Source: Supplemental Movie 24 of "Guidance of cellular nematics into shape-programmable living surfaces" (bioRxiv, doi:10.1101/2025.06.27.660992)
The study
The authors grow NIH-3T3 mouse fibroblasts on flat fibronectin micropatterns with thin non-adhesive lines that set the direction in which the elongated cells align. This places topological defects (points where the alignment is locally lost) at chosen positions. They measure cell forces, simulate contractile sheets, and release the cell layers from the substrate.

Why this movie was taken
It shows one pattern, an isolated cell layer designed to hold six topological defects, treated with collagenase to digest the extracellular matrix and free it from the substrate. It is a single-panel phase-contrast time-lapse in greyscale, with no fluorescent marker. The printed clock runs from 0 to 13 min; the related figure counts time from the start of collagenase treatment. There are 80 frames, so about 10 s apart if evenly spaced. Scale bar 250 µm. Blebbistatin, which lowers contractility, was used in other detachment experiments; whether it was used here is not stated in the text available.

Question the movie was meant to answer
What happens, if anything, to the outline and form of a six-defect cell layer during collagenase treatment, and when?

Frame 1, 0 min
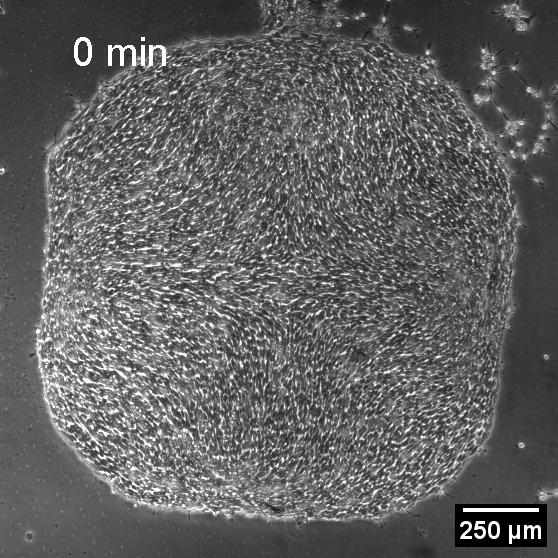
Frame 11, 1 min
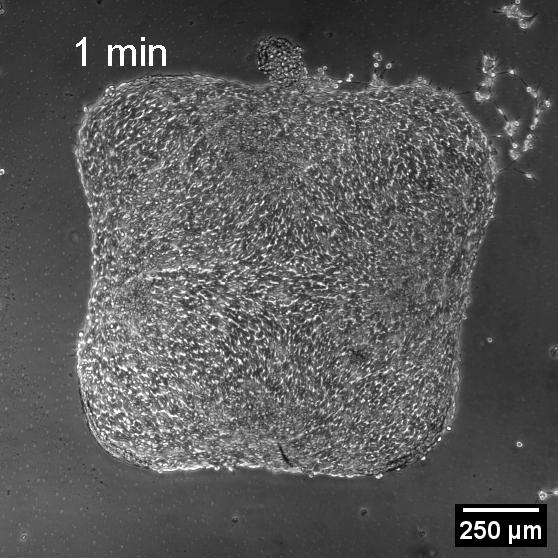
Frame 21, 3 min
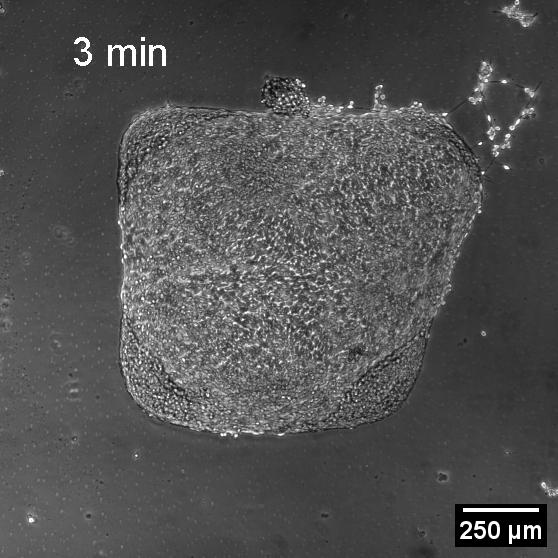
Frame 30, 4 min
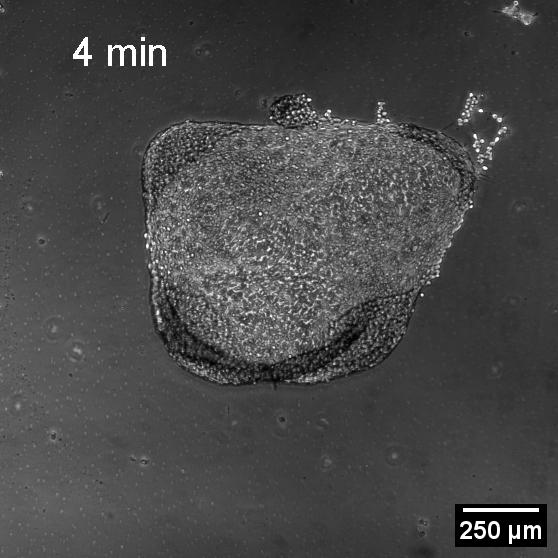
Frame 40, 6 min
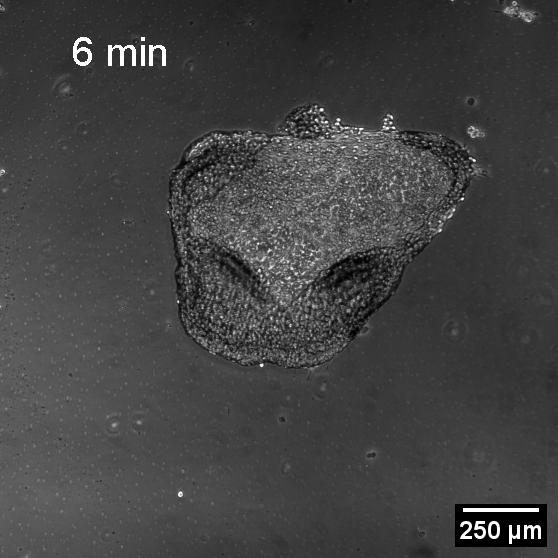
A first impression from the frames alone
Cells lose their elongated look faster than tissue shrinkage may explain. The centre starts as clear streaks of spindle cells. By about frame 21 it is shorter and more speckled, and by frames 40-60 the remaining flat band looks almost isotropic. The local shortening measured in the notes (about 20% along the cells at first, then moderate losses in both directions) seems too small to turn long spindles into near-round cells if cells simply deformed with the tissue. Cells may withdraw processes, tilt, or slip past neighbours after release, so the alignment that set the first contraction may be fading while folding proceeds. Changes in focus and thickness could exaggerate this.

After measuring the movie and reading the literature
Released cells round up mainly as sheet shortens
When a sheet of aligned fibroblasts is freed from its dish its spindle-like pattern fades to near-round within about four minutes, and most of that fading is what the sheet's own large shortening along the cells predicts, so a separate rounding of the cells need not be assumed, though a small one cannot be ruled out.

The first reader saw streaks of spindle-shaped fibroblasts fade to speckle in the flat part of a released sheet and thought this outran the tissue's shrinkage. The fading is real; the large mismatch is not.

First, what could not be tested or went the other way. There is no membrane marker, so real cell outlines were not measured. In the main movie 56 of 87 patches at frame 19 lay within 0.8-1.25 of prediction; 20 fell below and 11 above. Two sharper movies lost somewhat more elongation than strain predicts: ratio 0.92 in Movie 22 and 0.83 in Movie 26. After about frame 25 folding spoils tracking, so the late 'isotropic' band is untested.

I followed tissue patches by flow, checked on synthetic shrinkage. Texture elongation fell from 2.06 to 1.45 by frame 10 and 1.18 by frame 22. The tissue shortened along the cells to 0.79, then 0.57, with width unchanged. By frame 22 all 86 patches had shortened by more than the 20% the reader assumed. Shortening purely along the cells is the most direct way to make spindles round.

Warping frame 1 by the measured strain predicts 1.39 and 1.24 at frames 10 and 22; 1.37 and 1.22 were seen. A 20% shortening would have left 1.46, and the measured strain predicts better than 20% in 62 of 86 patches at frame 22. Little-contracted patches kept their streaks in the same frame. A further imposed 30% rounding would have been detected; about 12% would not. After undoing the strain, patches matched their own starting pattern better than a shifted control in 81 of 87 cases at frame 19, against wholesale slip, though single swaps are not resolved.

In Movies 22 and 26 the excess comes from streaks broadening across, not from shortening along, where length matches or exceeds prediction. Thickening or optics fits this. Movie 4 drifted by 9% with no strain, so the excess is not secure evidence of biology.

The paper states a gradual irreversible loss of cellular anisotropy on contraction and plots it for 12 two-defect islands in Fig. S8. Its model fixes orientation to the material, with which these data are compatible. PMC13274700 reports contraction greatest along the cells and falling order in peeled fibroblast sheets. What is left as new is a strain-matched check in three sheets, which makes the finding mostly ordinary.

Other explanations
(a) Cells withdraw processes beyond tissue strain. For: known in isolated cells; excess loss in Movies 22 and 26; streak length falls about 7% in Movie 4 by frame 16 with no strain (9.82 expected, 9.10 seen). Against: in Movie 26 length along the axis matches strain (6.19 vs 6.12 px at frame 42) and in Movie 22 it is longer than predicted. 0.08 as main cause. (b) Neighbour slip. For: registration decays. Against: unwarped patches match frame 1 better than their own shifted null in 86/87 patches at frame 10, 81/87 at 19, 78/86 at 22, but with correlation above 0.15 in only 86, 67 and 59; the flow is smoothed, so single-cell swaps are not directly tested. 0.05. (c) Focus, thickening, contrast. For: contrast SD 43.5 to 29.7 by frame 20; streaks widen across in Movies 22 and 26 with no tissue widening; Movie 4 drift. Against as main cause: extra blur hardly changes the main-movie prediction (1.28 vs 1.26). 0.07. (d) Cell tilt: cannot be told from thickening here. 0.05. Each may contribute to the residual.

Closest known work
Nearest: the source preprint, Fig. S8 (opened): same loss in 2-defect sheets; no strain comparison. PMC13274700 (opened, passages): NIH-3T3 sheets peeled from striped PDMS contract most along the cells (C-parallel 0.70, C-perpendicular 0.49), actin order falls but not to zero, nuclei become less elongated; differs in before/after images, no live tracking or strain-matched prediction, and it does contract across the cells. PMC10165398 (opened, passages): isolated HeLa cells lose area and aspect ratio over 15 min in Accutase through ROCK/actomyosin; differs in being single cells. PMC7613005 (not opened; abstract): vertex model and stretched Xenopus epithelium. Left as new: only the strain-matched check, in three sheets.

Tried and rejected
Unsigned aspect ratio made observed texture look rounder than predicted (1.29 vs 1.49, frame 25); rejected because strong contraction can flip predicted texture across the old axis and an unsigned ratio hides that. The size and sign of the residual depend on smoothing: without matched smoothing observed texture was more elongated than predicted (1.18 vs 1.09, frame 22); with it 3-6% less. Frame 4 as reference: ratio 0.93-0.98 at frames 7-25, but 0.89 [0.81,0.97] at frame 28. Restricting to well-tracked patches (correlation >0.3) leaves 0.96, 0.95, 0.93 at frames 10, 19, 22 with 84, 55 and 35 patches. The late least-strained quartile (length ratio above 1) probably contains tracking errors. Patches were chosen for elongation in frame 1, which biases prediction upward and may make part of the deficit. Nuclei in Movie 9 (1.2-1.3 to 1.05) were too coarse to compare with strain. Pulled-back images alone prove nothing, since stretching any speckle makes streaks; a shifted null was used.

